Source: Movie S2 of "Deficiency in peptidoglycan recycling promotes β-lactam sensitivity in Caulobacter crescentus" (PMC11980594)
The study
The authors delete or overexpress genes for cell wall (peptidoglycan) turnover and recycling in the bacterium C. crescentus, and test how the cells grow, divide and respond to antibiotics. One gene, sdpA, encodes a soluble lytic transglycosylase, a periplasmic enzyme that cleaves peptidoglycan.

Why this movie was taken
It is one of six time-lapse movies comparing wild type (CB15N) and the sdpA deletion mutant (RP47) on three β-lactams: ampicillin, cephalexin and mecillinam. This one is the deletion mutant with ampicillin (40 µg/ml in the supplement and figure legend; the main text says 30); Movie S1 is wild type with the same drug. Overnight cultures were diluted, grown for 2 h, then placed on a PYE agarose pad containing the drug and imaged at 30°C for up to 12 h. Single panel, grey transmitted light (apparently DIC), no fluorescent marker. No clock, scale bar or strain label is visible in the first and last frames; the frame interval is not stated. Identification rests on the caption and file order.

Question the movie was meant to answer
How do cells lacking sdpA grow, divide and change shape over time in the presence of ampicillin?

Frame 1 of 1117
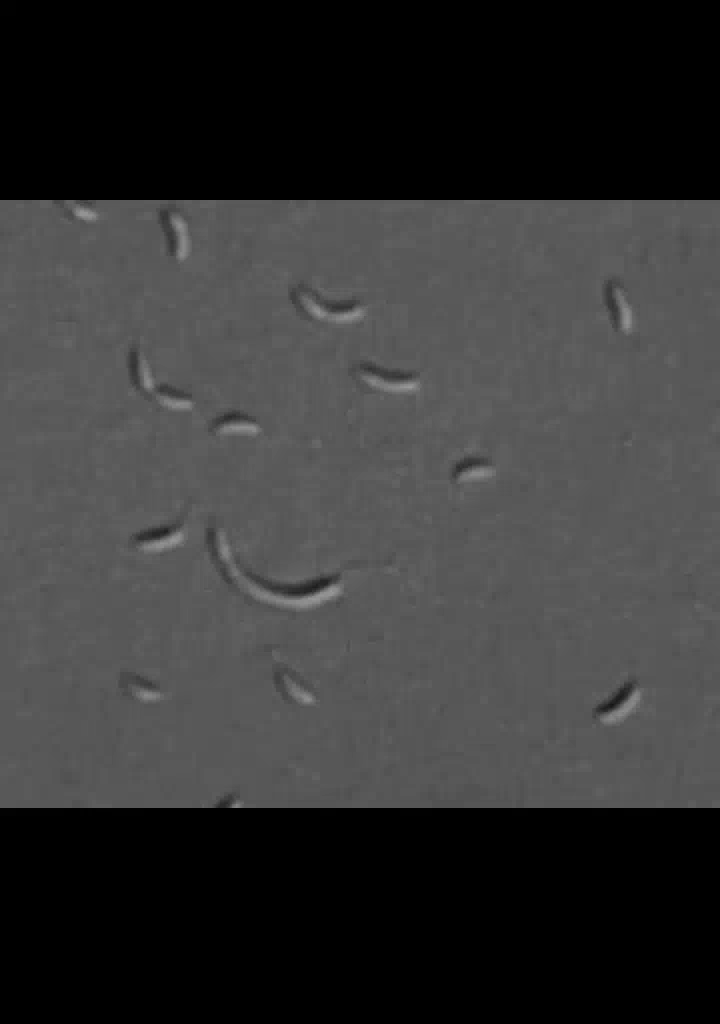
These *Caulobacter crescentus* cells, which lack the periplasmic lytic transglycosylase SdpA, still look largely normal at the start of ampicillin exposure. Each cell holds its shape with a thin peptidoglycan sacculus between its two membranes. In this species, crescentin bends the body, and division normally yields a motile swarmer cell and a stalked cell. To grow and divide, penicillin-binding proteins (PBPs) crosslink new wall while lytic enzymes such as SdpA cut glycan strands, releasing anhydro-muropeptides that can be recycled.

Ampicillin acylates PBPs and blocks crosslinking, though wild-type *Caulobacter* is known to resist it considerably through the β-lactamase BlaA. The test is whether cells without SdpA can still build wall, divide and keep their shape under the drug.

Most cells are short, smooth crescents with intact outlines, and I see no bulges or lysed ghosts. Thin extensions from a few poles are probably stalks. Two cells meet end to end at a sharp angle, probably a late predivisional pair or just-separated sisters. One cell is several times longer than its neighbours, with no clear constriction, so it has kept elongating without finishing division. Because this is the first frame, its filamentation probably predates most of the drug exposure and may reflect the mutation or the earlier culture.

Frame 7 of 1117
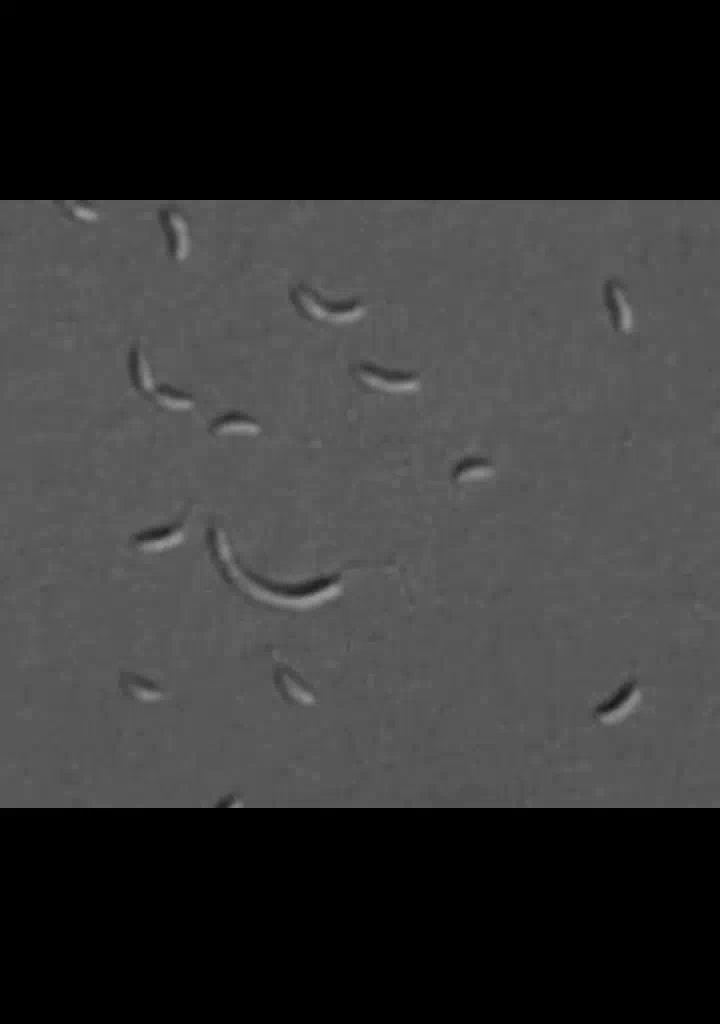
The cells show no visible growth, division or shape change over this interval. Every cell keeps its length and curvature, with no new bulge or ghost, so ampicillin has caused no immediate wall failure. That is expected even if the drug is already reaching its PBPs, because the existing sacculus still bears turgor, and damage usually appears only as growth and wall cutting outpace crosslinking.

The stillness does not show that growth has stopped. If the frames evenly span up to 12 h, only about four minutes have passed, against a doubling time of roughly 1.5 h known for untreated *Caulobacter* in PYE at 30°C. Elongation of a few percent would be hard to see here.

The two angled cells still meet at their poles, leaving open whether they have separated. The filament keeps a long, thin extension at one pole, supporting its reading as a stalk and suggesting that the cell retained polarity despite missing divisions.

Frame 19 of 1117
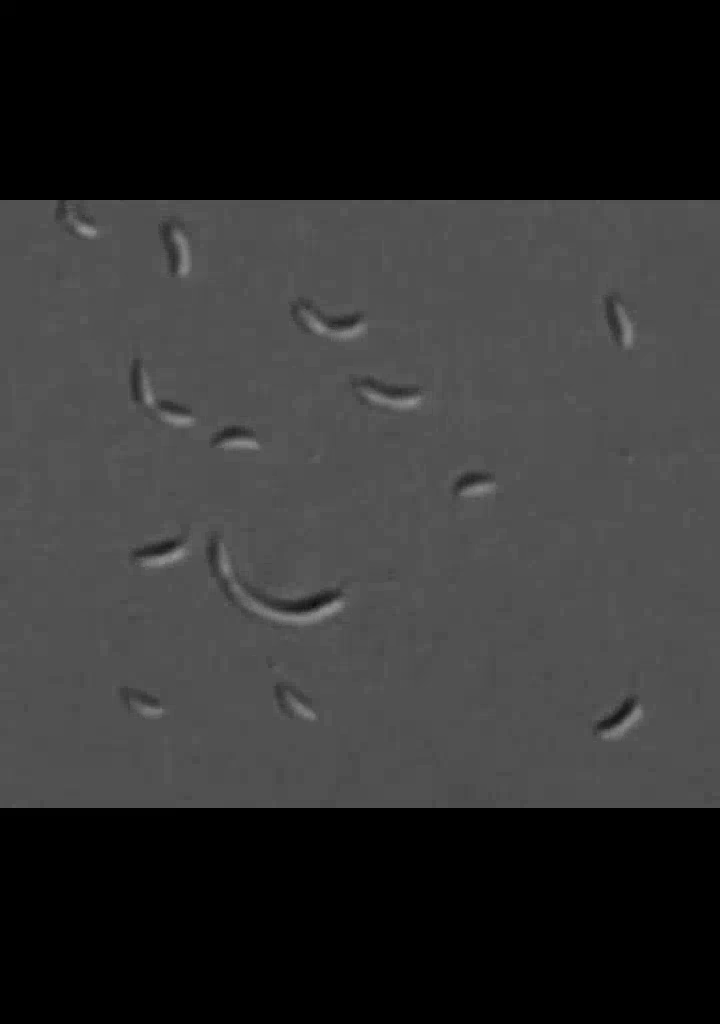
The mutant cells still show no clear growth, division or loss of shape, so ampicillin has not yet caused visible wall failure. Every cell that can be followed keeps its curvature and outline. The whole population shifts together, which is drift and not motility, and the two angled cells stay joined pole to pole without opening a gap.

If the frames evenly span 12 h, this interval is about eight minutes. Untreated cells would lengthen by roughly 6% in that time, too little to separate here from blur at the cell ends. Slow elongation may therefore be under way, and this stretch cannot distinguish drug tolerance from damage that has yet to build up.

The filament's thin polar extension has become almost invisible, but other fine detail fades with it, so lost image contrast is more likely than stalk shedding.

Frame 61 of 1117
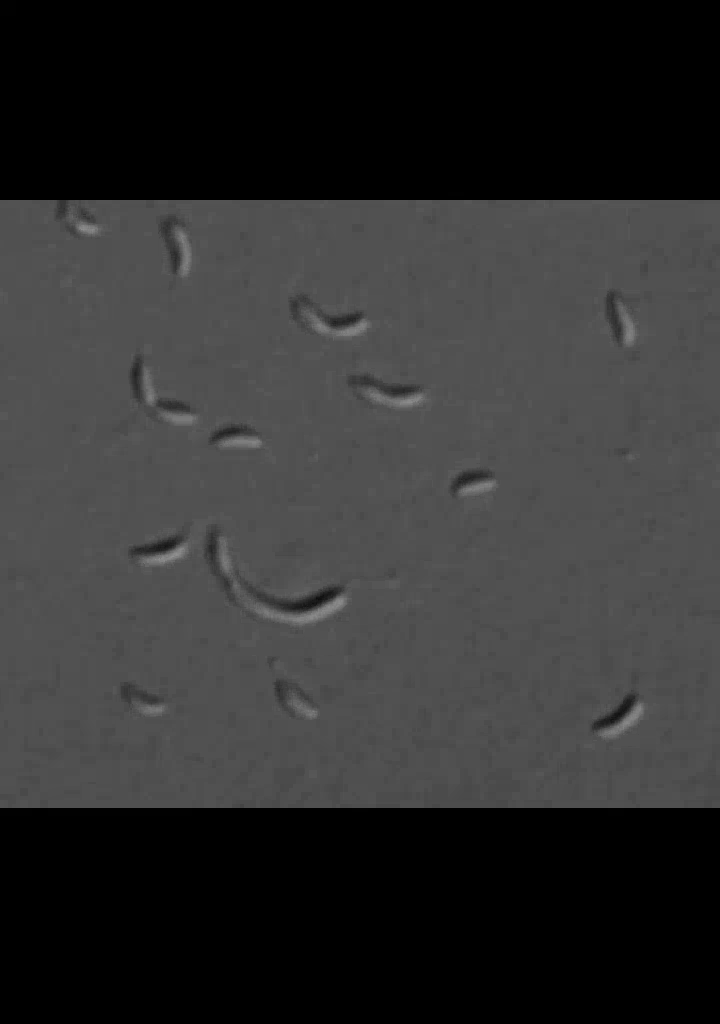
The mutant cells are now elongating, so at least some wall insertion continues in ampicillin. Several separate crescents end about 5 to 10% longer with their curved outlines intact, and the filament lengthens slightly too. Because the gain is gradual and cells in different orientations share it, growth explains it better than drift or blur. None bulges or lyses, so crosslinking is keeping pace with wall cutting, perhaps because BlaA is destroying the drug or the remaining lytic enzymes cover for SdpA.

If the frames evenly span 12 h, about 27 minutes have passed and untreated cells would gain roughly 20%. Growth may therefore be slowed, but the unknown interval makes that tentative.

No cell visibly completes division, and the angled pair stays joined. The filament shows a narrowing toward the end opposite its thin extension, possibly a constriction, though a bend could look similar. That extension is faintly visible again, confirming that it was not shed.

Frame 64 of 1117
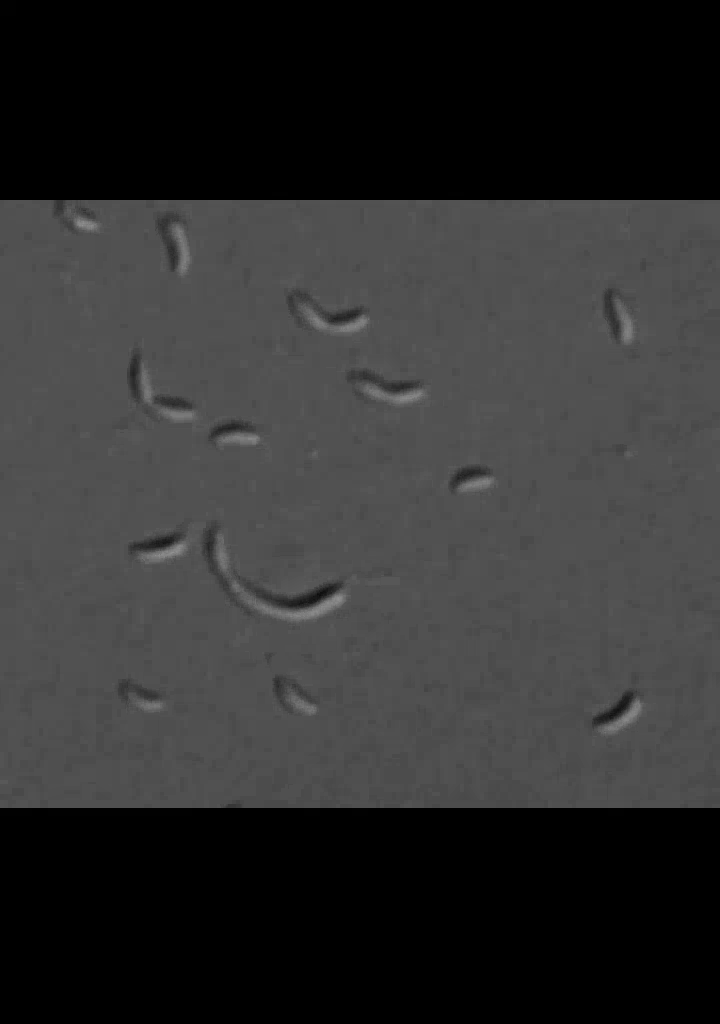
The mutant cells show no further measurable growth, division or wall failure over these three frames. Each keeps its length, curvature and smooth outline, and the small shift they share is drift, which also brings back into view, at the border, the edge of a cell that was there at the start of the movie.

If the frames evenly span 12 h, only about two minutes have passed. Even untreated cells would lengthen by only 1 to 2%, so this stillness does not contradict the slow elongation seen earlier. It does show that no cell suddenly lost its wall's ability to hold turgor.

The filament's narrowing has not deepened and looks, if anything, slightly less distinct, so it remains unclear whether a division site is constricting there or the cell simply bends. The angled pair still touches at the poles, and the filament's probable stalk remains faintly visible.

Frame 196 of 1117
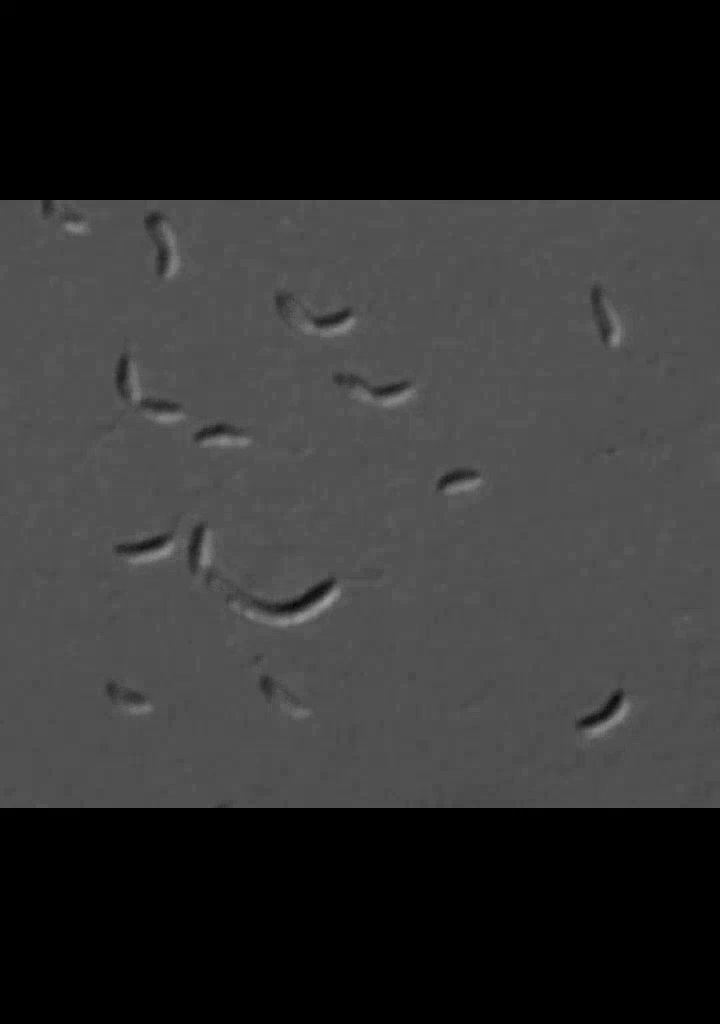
The mutant cells keep elongating and now also seem able to build a septum in ampicillin. Separate crescents gain about 5 to 15% in length and keep their curvature, so the wall still bears turgor. If the frames evenly span 12 h, that took about 85 minutes, in which untreated cells would nearly double, so growth is probably slow.

The filament's narrowing resolves gradually into a boundary: its terminal segment, about one normal cell long, straightens and gains a rounded inner end. This looks like deep constriction or completed division and supports the earlier constriction reading; it would mean that the septal PBPs still function and other hydrolases can substitute for SdpA. The pale stretch beside it is not good evidence of lysis, because cell parts lying along the same axis fade similarly, as DIC contrast depends on orientation.

A thin line, probably a stalk, runs from the angled pair's junction. It was already faintly there near the start of this interval, so it is not a new outgrowth, only easier to see. Because stalks grow at old poles, the pair may be touching by those poles, making my earlier sister-cell reading less likely.

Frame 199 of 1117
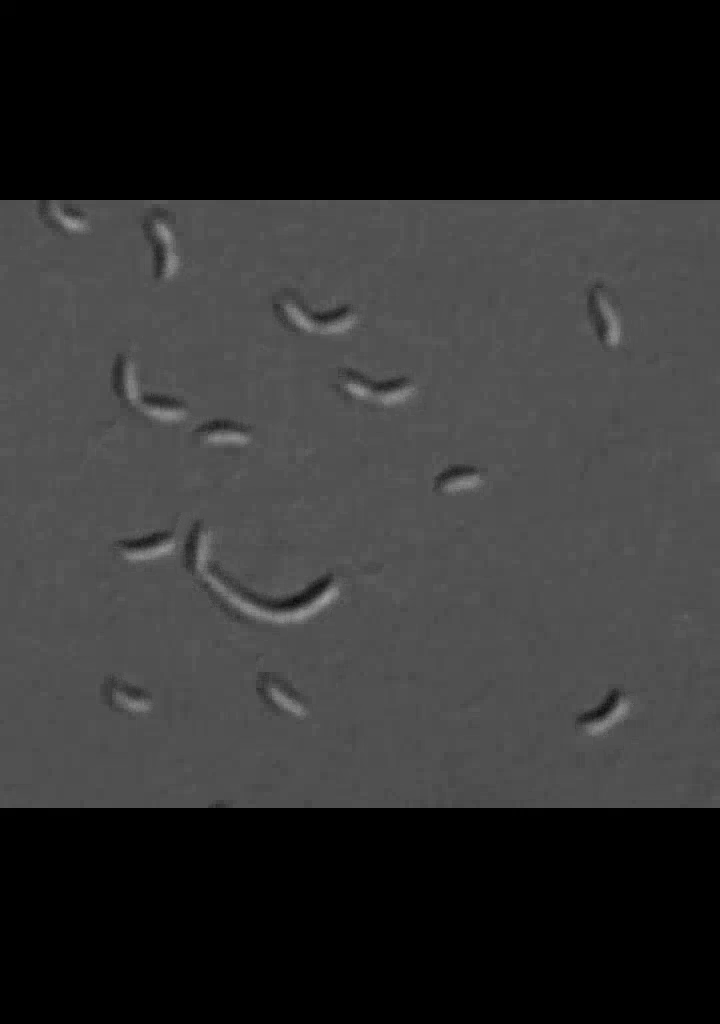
The mutant cells show no measurable growth, completed division or wall failure over these three frames, about two minutes if the movie evenly spans 12 h. The filament's pale stretch is again a continuous, full-width cell body. The wall and cytoplasm there were therefore intact, and the fading came from focus or contrast, since several other crescents regain their faint ends at the same moment. A lysed cell would not refill this way.

This also weakens my last note: the terminal segment's rounded inner end and apparent separation were partly that same contrast loss, so completed division is not established. The segment now meets the rest of the filament at a sharp kink with only a slight notch. A constriction still held together by envelope, or two sisters touching, both fit, as does a simple bend.

Ampicillin has thus still not visibly broken the balance between wall synthesis and cutting, but whether the septum can finish without SdpA remains open.

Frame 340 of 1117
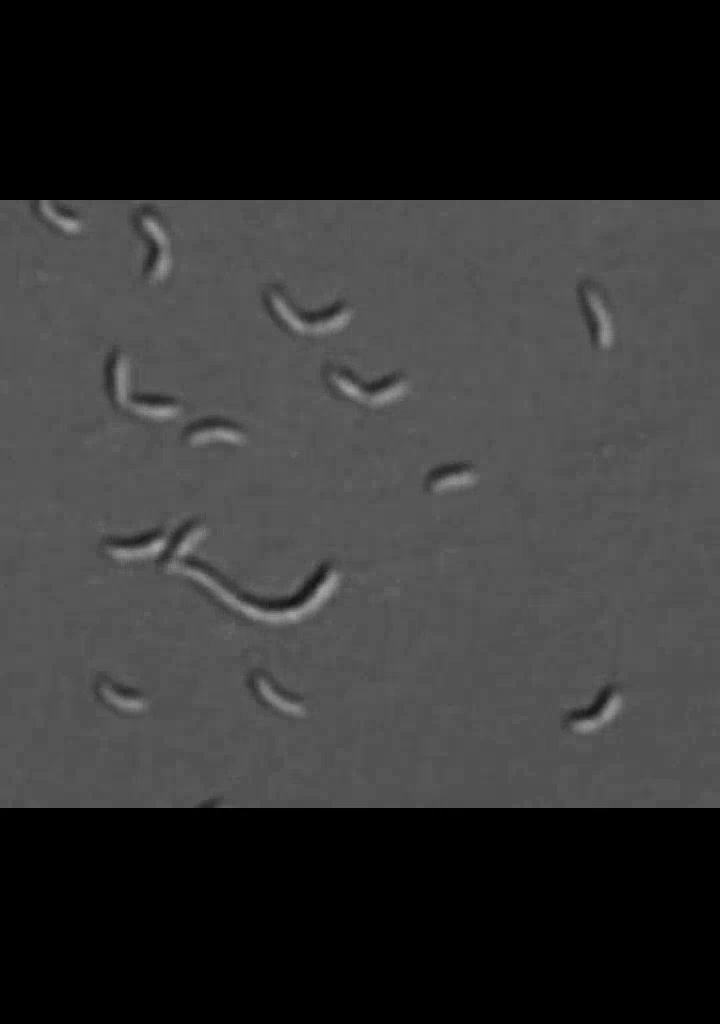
The filament's terminal segment now behaves as a separate or nearly separate cell, so division there has probably gone to, or near, completion in ampicillin without SdpA. The segment pivots steadily about its junction with the filament, closing the angle from well over a right angle to about 90°, while both keep full-width bodies. This favours two sisters touching, or a thin remaining envelope link, over the simple bend I left open. Elongation while the agarose holds their far ends probably drives the pivot: the filament lengthens by roughly 25%, pushing its end under the segment and the segment against a neighbouring cell.

Other cells gain about 5 to 20%. If the frames evenly span 12 h, that took about 90 minutes, still far below untreated growth. Several longer crescents now kink more sharply near midcell, perhaps starting to constrict, but none splits. No cell bulges or lyses, so wall insertion continues slowly and still matches cutting.

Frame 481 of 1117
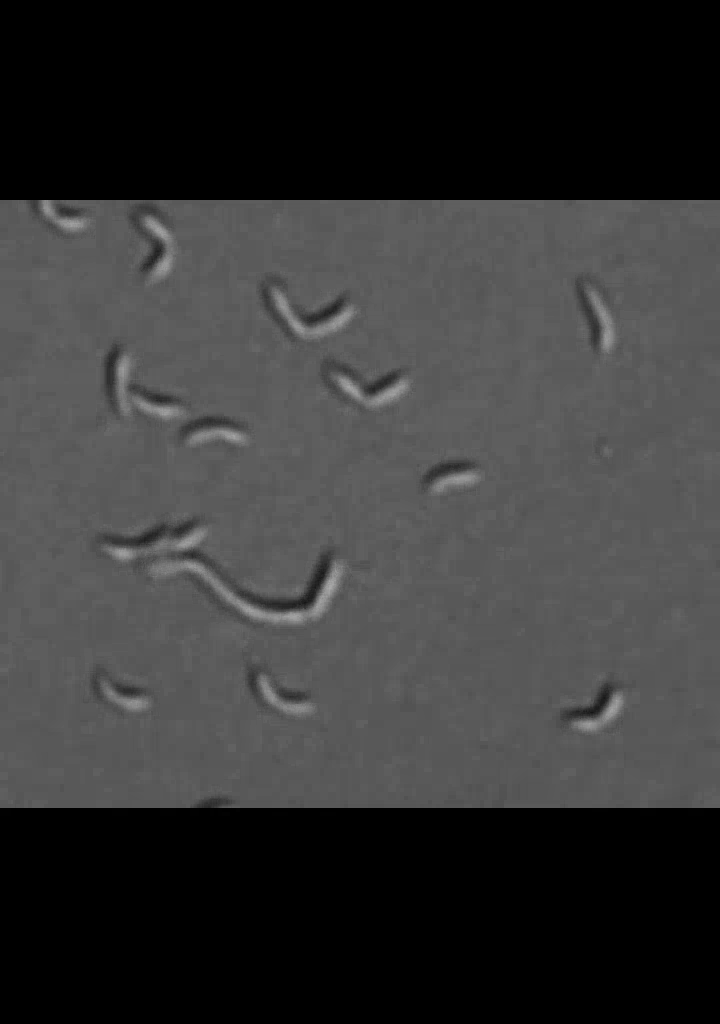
The filament and its terminal segment are now clearly two cells, so this mutant can complete at least one division in ampicillin without SdpA. The filament's new pole slides steadily past the segment and emerges alongside the neighbouring cell, while the segment swings into line with that neighbour. A remaining envelope link would have held the two ends together. The angled pair are separate cells too: the upright one extends its pole past the contact point.

Elongation probably drives this sliding. The filament gains roughly 20 to 25%, most other cells about 5 to 15%. If the frames evenly span 12 h, that took about 90 minutes, so growth remains slow.

The filament develops a sharp corner near its far end, and several crescents kink further near midcell. These could be early division sites, or places where the drug makes localised wall growth uneven or easier to bend under agarose confinement. None has split there, bulged or lysed, so the wall still contains turgor.

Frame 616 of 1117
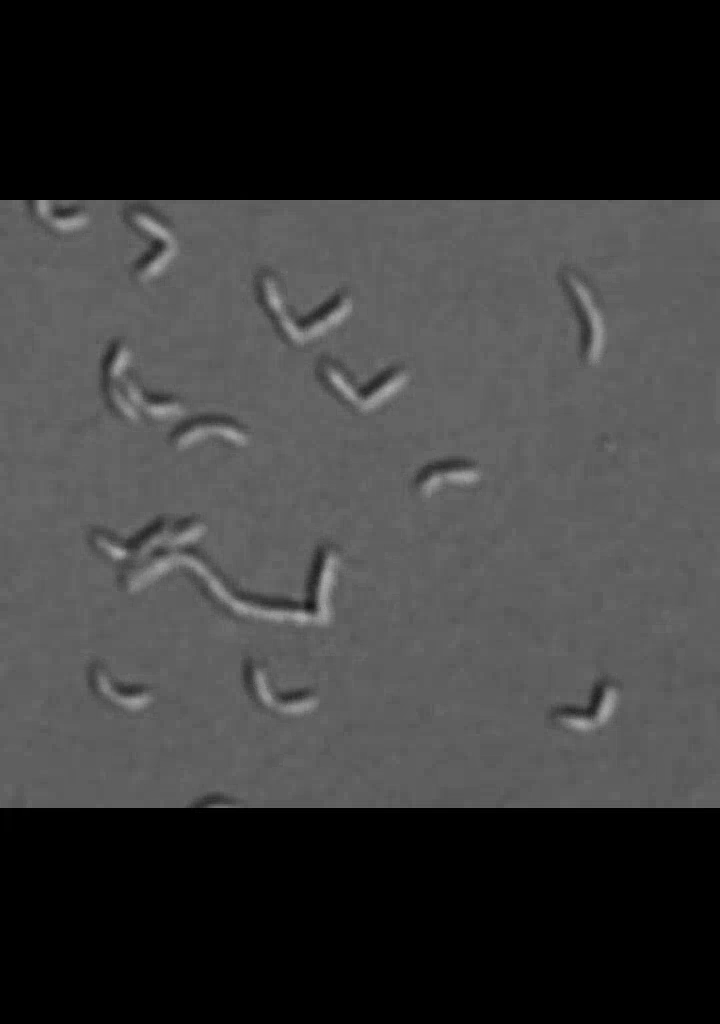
The mutant cells keep inserting wall in ampicillin, but their bending is concentrating at single sites. Several crescents have become chevrons, with two fairly straight arms meeting at a sharp corner, usually near midcell, and the filament's corner closes gradually to roughly a right angle. Probably the drug disturbs zonal wall growth around the division site, so one side gains more wall than the other. A constricted hinge could also fold this way, but no clear gap or notch separates the arms, and none splits, which weakens the early-division reading. Not every cell responds alike: the arc beside the angled pair stays smooth.

Most cells gain about 10 to 20%, as does the filament. If the frames evenly span 12 h, that took nearly 90 minutes, so growth remains slow without clearly stopping. As the angled pair grow, their ends slide alongside each other, further confirming they are separate. I see no clear bulge or lysis, so the wall still holds turgor, even at the corners.

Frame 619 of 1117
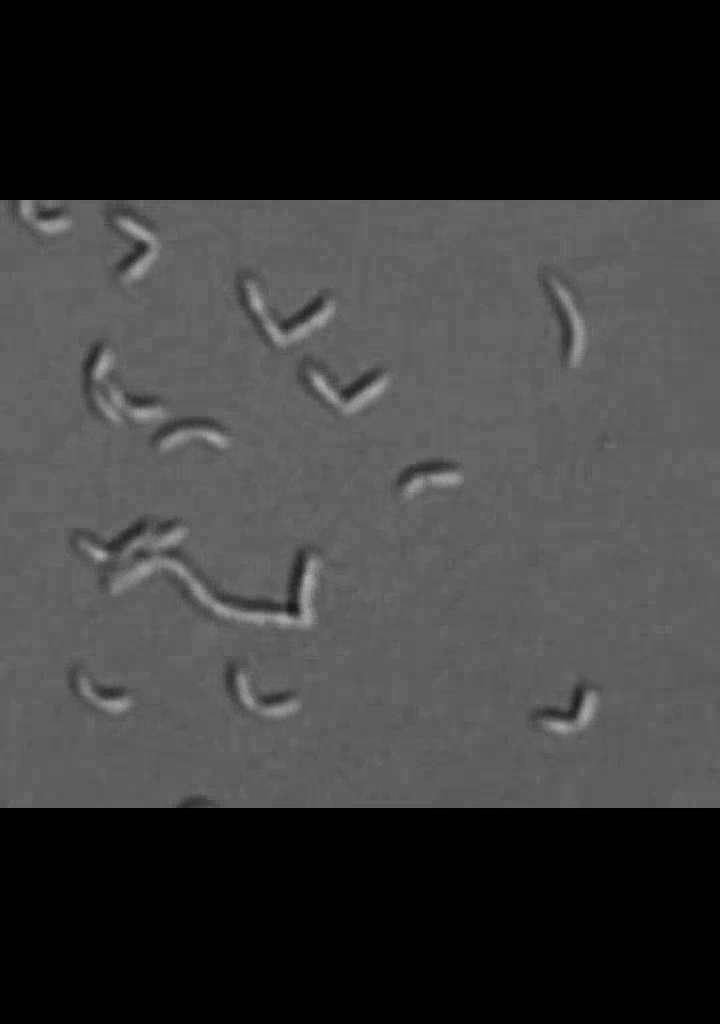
The mutant cells show no measurable growth, division or wall failure over these three frames, about two minutes if the movie evenly spans 12 h. At the slow rate of the previous interval, they would lengthen by less than 1%, so this does not mean elongation has stopped. All the cells shift together by about a cell width or more while keeping their spacing and orientation, which is movement of the pad or stage and not motility or growth pushing them apart.

The chevrons and the filament's corner hold their angles, with no new notch or gap between the arms. This fits bends that build up slowly through wall growth, but it cannot separate uneven wall insertion from a stalled division site. The filament, its former terminal segment and the overlapping angled pair also keep their contacts. No cell bulges or lyses, so even the sharply bent walls still bear turgor in ampicillin.

